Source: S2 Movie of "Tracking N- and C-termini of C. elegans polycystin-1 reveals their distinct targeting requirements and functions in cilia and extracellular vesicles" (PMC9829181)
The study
The authors use CRISPR to put fluorescent tags on the worm's own LOV-1 (polycystin-1), at its N-terminus, C-terminus or both, and follow the protein in male-specific ciliated sensory neurons of living animals.

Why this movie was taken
It belongs to the time-lapse confocal imaging of tagged LOV-1 in sensory dendrites, which was analysed with kymographs; a companion movie shows the N-terminal tag. Shown here is LOV-1 tagged at its C-terminus with mNeonGreen (LOV-1::mNG), in greyscale; brighter means more tagged protein, though some autofluorescence is possible. The animals are day 1 adult males, anaesthetised with levamisole on agarose pads. No mutant is named; whether the strain also carries the N-terminal tag is not stated. The view looks like the male tail, where the ray (RnB) neurons lie, but the caption does not say so. One panel: a wider view at the start, a closer view at the end. The printed clock runs from 0 s to 1 min 27 s; whether it restarts between views is unknown. Scale bar 10 µm in both views.

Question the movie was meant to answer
Does C-terminally tagged LOV-1 move within sensory dendrites, and if so, in which directions, how fast and how often?

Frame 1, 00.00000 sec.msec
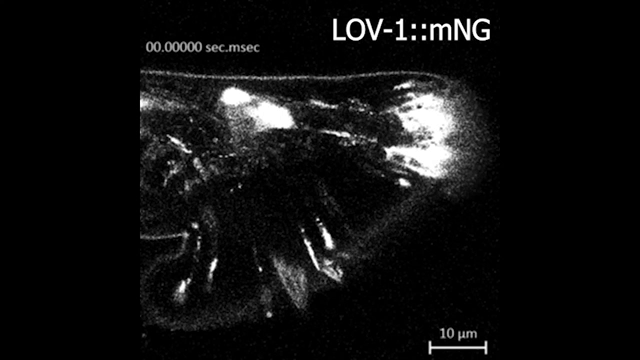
This is probably the tail of an adult male, where ray neurons (RnB) and the hook neuron HOB use cilia to sense mating cues. From other work, LOV-1 acts there with the TRP channel PKD-2 in response to hermaphrodite contact and vulva location. LOV-1 is made in the cell body, carried along the dendrite, probably in membrane vesicles on microtubule motors, and delivered to the cilium, where some polycystin also leaves in extracellular vesicles. Polycystin-1 proteins can be cleaved at the GPS site, so the C-terminal tag follows the membrane-spanning part whether or not the N-terminal portion stays attached.

The animal is anaesthetised, so intracellular transport should stand out from body movement, and the experiment asks whether that cargo moves, which way and how fast.

At time zero, LOV-1::mNG appears unevenly distributed. Two intense bodies beneath the upper body wall are plausibly ray neuron somata, rich in newly made protein. Small puncta, some lined up in rows, fit vesicles in dendrites, while elongated streaks toward the lower margin fit ray endings, possibly with cilia. The saturated tail end and the faint body outline may include autofluorescence. A single frame cannot separate moving puncta from stationary ones.

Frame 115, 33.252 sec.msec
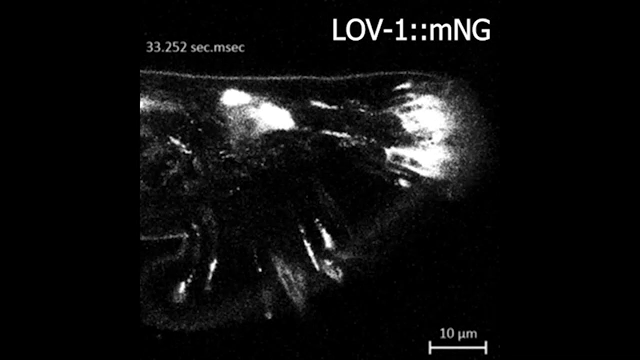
LOV-1::mNG is being carried rearward along thin neurites, while most of it stays in place. Beneath the somata, puncta leave the bright streak that lies further forward and run toward the tail at roughly 0.7–1.2 µm/s. The clearest begin at about 22 s and 30 s, and the earlier one covers more than 4 µm along a nearly straight path. Further back on the same route, a punctum had already run about 4 µm between 5 and 10 s. The runners pass a short row of beads that hardly moves, which is why the dotted line keeps changing its spacing. In the upper process behind the somata, another punctum travels about 3 µm toward the tail end between 18 and 22 s, then merges with a stationary bead.

Neighbouring somata and streaks shift by only about 0.1 µm, so body movement does not explain this. Straight runs at this speed fit vesicles on microtubule motors; in other worm sensory dendrites, channel cargo also travels mainly by directed transport (PMC9300729). No comparable forward run stands out.

The ray endings keep their LOV-1 distribution, suggesting large, stable pools, although the somata are too bright here to show modest loss. Fainter tissue and the body outline dim gradually, probably from photobleaching, so the loss of weak puncta need not mean export.

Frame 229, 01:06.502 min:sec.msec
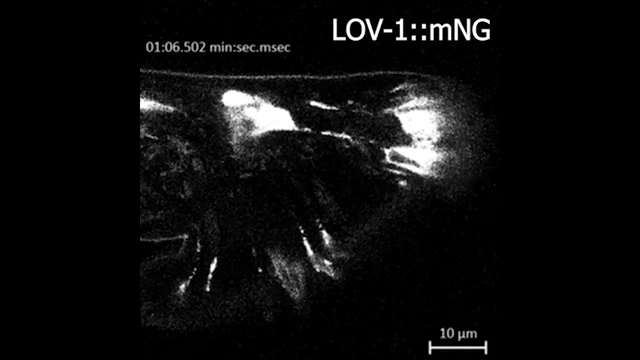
LOV-1 cargo keeps running rearward in the thin neurites, without clear net redistribution, until the whole view changes plane at about 57–60 s. Beneath the somata, the punctum that set out at 30 s finishes its run by about 38 s. In the upper process two puncta race toward the tail end between 36 and 41 s, at about 1.5 µm/s. Another punctum waits for several seconds ahead of the forward streak and merges with it at 42 s; a bead then stands at the streak's far end from about 47 to 52 s, and from 53 s a bead leaves this end and runs beneath the somata at about 1 µm/s. These sightings may be one vesicle that moves, pauses and moves again. The last run was under way before the plane changed, so a depth shift does not explain it.

Between 57 and 60 s tissue far apart changes together: the soma signal broadens, the forward streak fades, and two ray endings become beaded lines. Transport would not rearrange separate neurons at once, so the worm or focus probably shifted slightly in depth.

The new plane better exposes the neuron's layout. A thin process leaves the somata and lines up with the bright streak running toward the tail tip, plausibly a dendrite, and the beads along the rays fit LOV-1-carrying vesicles or membrane clusters near the sensory endings.

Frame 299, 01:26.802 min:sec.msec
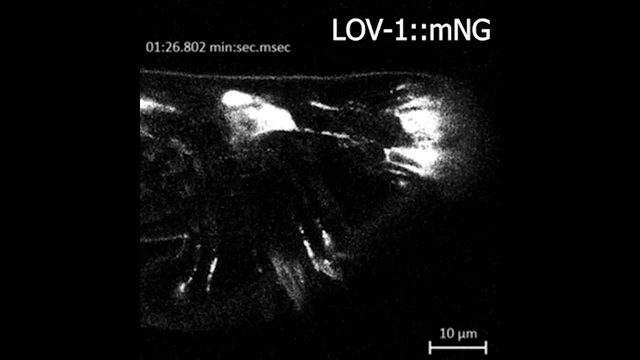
LOV-1 still behaves as two pools: a large one that stays put and a sparse one that travels in the thin processes. Between about 67 and 72 s faint puncta run rearward at about 0.8 µm/s, one approaching the place where the forward streak had been and another on the path behind the somata. From 79 to 82 s two brighter ones follow each other beneath the somata at about 1 µm/s, and at 80–84 s one moves along the upper process toward the tail end. These straight, same-way runs fit LOV-1 vesicles on microtubule motors, while the steady segments may be paused or membrane-held protein.

At about 78 s many structures change together again, and the pattern partly returns to that seen before the earlier depth shift, so the worm or focus moved a second time; a smaller step occurs at 70 s. The clearer dotted extension of the upper process after this moment can be explained that way. The runs lie within stretches when the plane was steady.

The most forward ray loses its upper segment yet keeps its tip bright. Part of this loss precedes the 78 s step, so cargo leaving the segment may contribute, but bleaching and defocus do too, and no large gain at the tip proves delivery to the cilium.

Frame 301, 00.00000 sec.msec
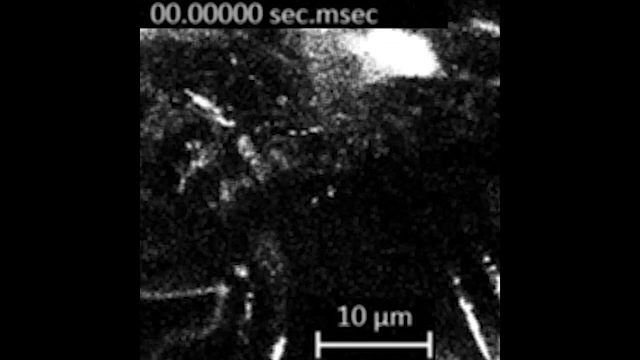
The clock has restarted, so this is not LOV-1 redistributing over an interval: it is a roughly twofold closer view of the same animal, with the soma, the rays and the angled tissue outline in matching positions. The dotted row beneath the soma is back and the soma is compact, as at the first time zero, so this is the same recording replayed from before the 57–60 s shift.

The closer view supports a thin neurite there. LOV-1::mNG forms three or four beads roughly 1 µm apart along one line, with fainter puncta continuing forward, as expected of vesicles or membrane clusters confined to a narrow process. In the rear rays, small beads lead into a solid streak several micrometres long, fitting sparse cargo in the dendrite and a denser pool near the sensory ending. Whether that pool lies in the cilium cannot be told without a ciliary marker, and this one frame does not show which beads travel.

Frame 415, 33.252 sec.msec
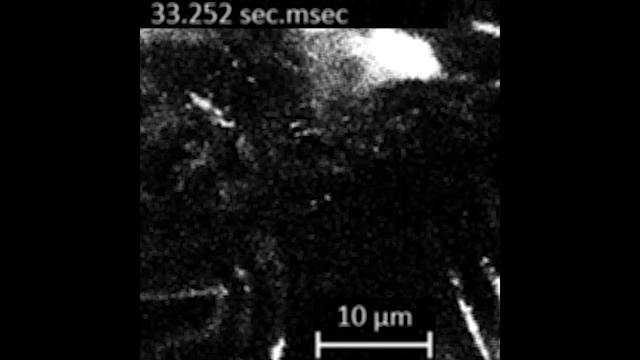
LOV-1::mNG travels rearward through a thin neurite beneath the soma while a row of beads beside it stays put. The resting beads keep one line throughout. From about 19 s puncta cross the gap between the bright forward streak and these beads: faint ones at 19–24 s, a clear one from 22 to 29 s at about 1 µm/s, and another from 30 s at about 0.7 µm/s. Their path lies about 0.7 µm to one side of the resting row, so by 33 s the runner and the row form two short parallel traces. This may be two neighbouring neurites, or moving and held cargo within one wider bundle.

All these runs go the same way, out of the streak and toward the tail, as expected of vesicles on microtubule motors. Because the forward cell body supplying this neurite is not resolved, calling this movement away from the soma, toward the rays, is a guess.

The soma, bright streak and rear ray endings hold still, arguing against gross body movement. Two puncta above the streak also stay in place; one brightens at about 5.6 s and then fades, as if a vesicle briefly joined or passed a held cluster. Diffuse patches dim steadily, probably by bleaching.

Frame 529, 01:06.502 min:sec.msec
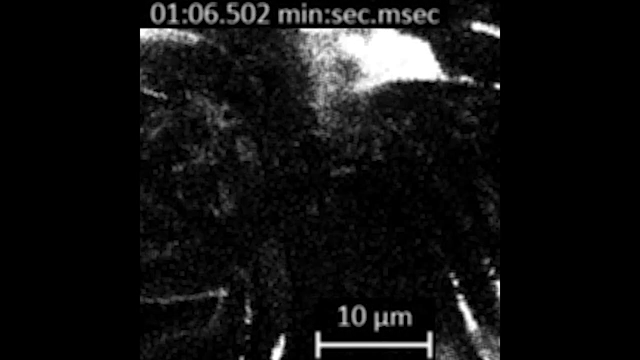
LOV-1::mNG cargo moves, pauses and moves again along the thin neurite beneath the soma before the sampled tissue itself shifts at 57–60 s. The runner seen at 33 s continues rearward and reaches the soma's lower front edge by about 38 s, which ends the two parallel traces; the resting beads fade slowly. At 47–52 s a bead sits at the near end of the bright streak. It then leaves, and a bead crosses the gap from about 53 s at 1 µm/s, covering about 3 µm between 54 and 57 s and reaching the soma's lower edge by 60 s. The continuous path makes one vesicle likely, and much of the run precedes the shift. The long halt at the streak's end suggests cargo can be held there before motors take it on.

Between 57 and 60 s the long-stable streak disappears almost entirely, the soma gains a sharp lower edge running into a thin process, and one ray becomes a beaded line. Such distant, simultaneous changes match the wider view's jump. The streak was probably lost from focus rather than transported.

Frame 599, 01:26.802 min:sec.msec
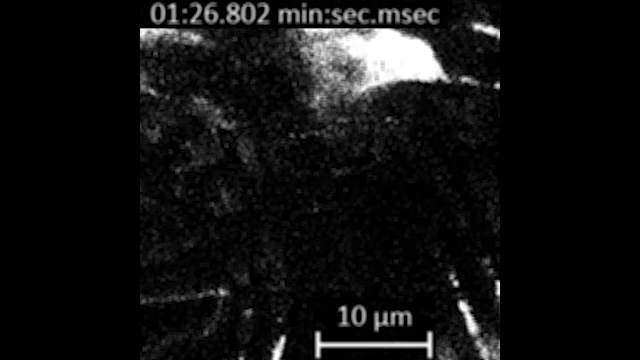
LOV-1 still divides into a large held pool and sparse, travelling cargo, with no net redistribution over these 20 s. The soma, the process leaving it and the main ray endings keep their places, but the plane is not fully settled: at about 78 s many structures change together and the earlier pattern partly returns, including some signal where the forward streak had been. A darker round patch in the diffuse signal beside the soma persists, possibly a nucleus, from which a membrane protein would be excluded.

Just after this step, between about 79 and 82 s, two bright puncta run rearward one behind the other beneath the soma, at about 1 µm/s, along the route used before the first shift. Transport there has therefore continued even though the streak that marked the neurite was out of focus.

In one thin ray, LOV-1::mNG is a nearly continuous segment about 2 µm long at first, separates into beads, and is reduced to one main bead by 87 s. Beads leaving it along the dendrite would produce this, but the change of plane also dims so thin a process. In the rear ray, two beads stay next to the streak, suggesting paused or anchored cargo.

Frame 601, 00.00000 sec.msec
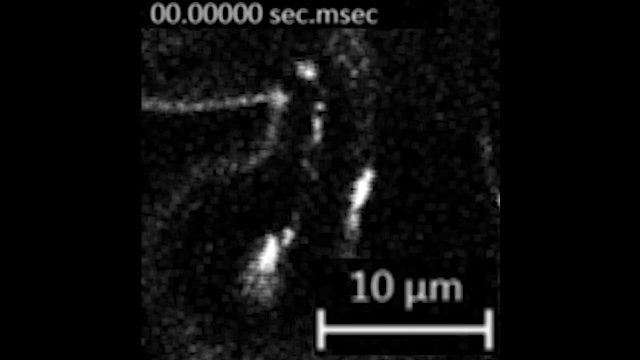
LOV-1::mNG cannot have rearranged into this pattern, because the clock has restarted on a view about 1.5 times closer, now centred on the more forward rays. The angled tissue outline and nearby ray streak match in relative position, so this is probably the same recording replayed from its start.

Here the tagged protein concentrates near the sensory endings: two rays carry dense streaks a few micrometres long, each fading toward one end. Above one of them, a larger spot, a bead and a short segment form an interrupted path of roughly 10 µm that continues through fainter puncta to a bead beside the streak. This would fit vesicles spread along a dendrite supplying an ending-associated pool, although the gaps leave its continuity unproven.

If this is the thin ray I described at 60–87 s, its beading existed at time zero, so the later depth shift probably did not create it. One frame cannot show which beads move, and without a ciliary marker the streaks may be cilium or distal dendrite.

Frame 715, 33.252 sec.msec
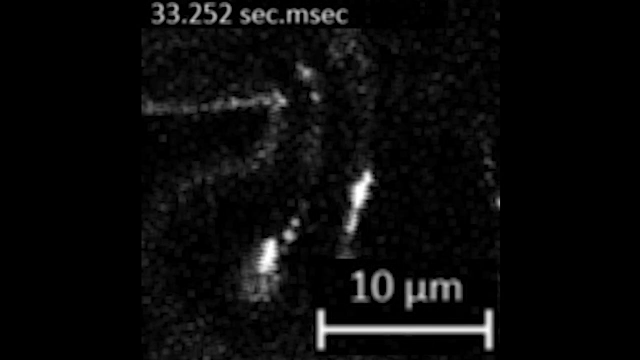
LOV-1::mNG travels toward the ray endings along thin dendrites, while the endings keep their dense streaks. The clearest case lies above the farther streak: a faint punctum moves about 2 µm toward the ending between 12 and 14 s, and another covers about 4 µm between 18 and 24 s, approaching the streak's edge. Their speeds, about 0.8–1.2 µm/s, and straight paths fit vesicles carried by microtubule motors toward a large, held pool.

In the other ray the short segment shrinks to one elongated bead by about 11 s, becomes a chain of three or four beads between 16 and 28 s, then largely fades by 33 s, leaving a bead near the larger spot. Repeated beading along the same line strengthens the case for one continuous neurite, with cargo joining and leaving the segment, although beads there are too crowded to follow individually. The adjacent body outline dims far less, so bleaching alone is unlikely, though slight defocus remains possible.

Beside the nearer streak, the bead opens into a small hook for about 16 s and becomes two separate beads by 33 s, perhaps vesicles pausing at a dendrite–cilium junction.

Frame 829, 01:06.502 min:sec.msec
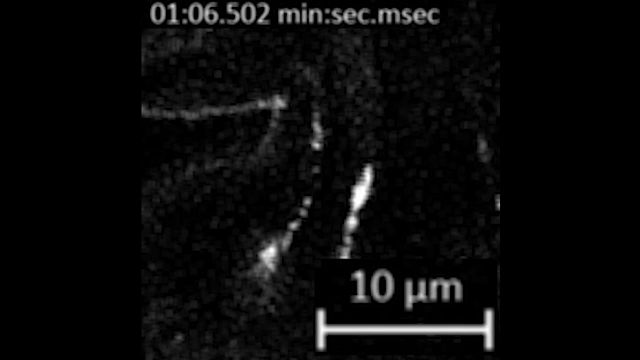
LOV-1::mNG now marks a nearly continuous thin neurite leading to the nearer ray ending, supporting my idea of one dendrite whose path was interrupted before. By 66 s a segment about 2 µm long and a chain of beads trace roughly 8 µm to the streak's edge. Much of this emerges at 57–60 s, with the depth shift noted earlier, so the dendrite probably came into focus rather than suddenly filling with vesicles. The streak drops in the same step, and otherwise dims along with the body outline, so defocus and bleaching account for it without export.

Once the dendrite is in focus, a bead probably leaves the segment toward the ending at about 63–65 s, moving at 1 µm/s or somewhat faster, and merges with a bead about 4 µm from the streak. That second bead showed faintly before the shift and holds its place through 66 s, which fits cargo paused or held at a fixed site that moving cargo reaches.

Some change precedes the shift. The two beads beside the streak merge into a short arm by 38–44 s, which weakens by 50 s. The other streak likewise develops a bead by 44 s that stays put.

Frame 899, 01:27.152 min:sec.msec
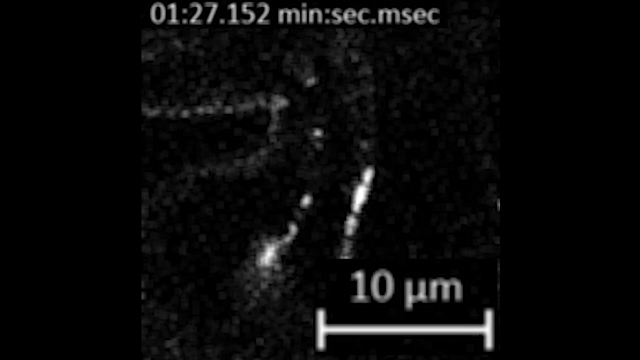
LOV-1 cargo moves toward both ray endings, while other LOV-1 stays at fixed sites. In the nearer ray, beads peel off the tipward end of the 2 µm segment at about 72–74 s and again at 75–77 s, cross the gap at about 1 µm/s, and merge with the bead about 4 µm from the ending. That bead keeps its place and is bright at 87 s, so it may be a docking site or paused cargo. The gap then empties, and the segment is down to one main bead by 83 s.

Above the farther ending, one punctum runs from 75 s and comes close to the streak's edge by 81 s; another sets out at about 83 s and is about 1 µm short at 87 s. Both travel at about 0.9 µm/s. This is movement toward the sensory ending, though entry into a cilium cannot be seen without a ciliary marker.

One bead above the segment in the nearer ray appears to move the other way, by about 1 µm at 78–80 s, the only candidate here for return traffic. It is uncertain because the plane changes at about 78 s. The same step explains why the nearer ending and the body outline brighten together, so that gain is not evidence of delivery. The other ending changes little.

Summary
Male sensory neurons make LOV-1 in the cell body and, from other work, send it along the dendrite to the cilium, where it helps sense the mate. In this probable tail view, LOV-1::mNG forms a large, steady pool in the soma, process segments and ray endings, and a sparse pool of puncta that travel along thin neurites. The two closer views replay the same 87 s recording, so they add detail rather than independent evidence.

Puncta run rearward beneath the soma (from 22, 30, 53 and 79 s), toward the tail end in the upper process (18–22 and 36–41 s), and toward the endings of two forward rays (10–24 and 72–87 s), mostly at about 1 µm/s. Some wait for seconds before moving on. The animal or focus shifted at 57–60 s and partly returned at 78 s, so changes at those moments are not transport. Overall dimming is probably mostly bleaching.

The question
Yes: C-terminally tagged LOV-1 moves within these neurites. Individual puncta keep straight, steady runs of 2–6 µm while neighbouring structures stay still.

Direction: nearly all resolved runs go rearward or, in the rays, toward the sensory ending. In the rays that is the direction of delivery. Beneath the soma it probably is too, since the companion N-terminal-tag movie shows a similar neurite passing rearward from a more forward cell body. One slower step away from a ray ending (about 78–80 s) is the only candidate for return traffic here, and it overlaps a focus change. In the companion movie, beads move both ways in a ray dendrite, so return traffic may simply be too faint here.

Speed: about 0.7–1.6 µm/s, mostly near 1 µm/s, excluding pauses. Frequency: about five or six runs in 87 s beneath the soma and at least four in one ray. These are minimum counts, because bleaching, crowding and the depth shifts hide others. Much of the LOV-1 does not visibly move.

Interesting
1. A bead about 4 µm from the nearer ray ending stays from 55 to 87 s, and moving beads merge with it. This may be a docking site or a stalled vesicle. Confidence is high that it is stationary, moderate that cargo reaches it, low on the cause. Bleaching the bead and watching for recovery, with a ciliary-base or microtubule marker, would test it.

2. The farther ray ending is built of a long segment and shorter ones; a constriction is already present early and sharpens by 53 s, before the depth shift, which then reveals another piece. LOV-1 may occupy separate membrane domains, such as distal dendrite, ciliary base and cilium. Confidence is moderate that the first constriction is real, low on identity. Z-stacks with transition-zone and axoneme markers would test it.

3. Cargo seems to be held at the ends of bright stretches: one punctum merges with the forward streak at 42 s, and a bead waits at its far end from 47 to 52 s before one runs on. The stretches may be stores where vesicles pause. Confidence is moderate on the pause, low on whether it is one vesicle. Photoconverting LOV-1 in such a stretch would test it.

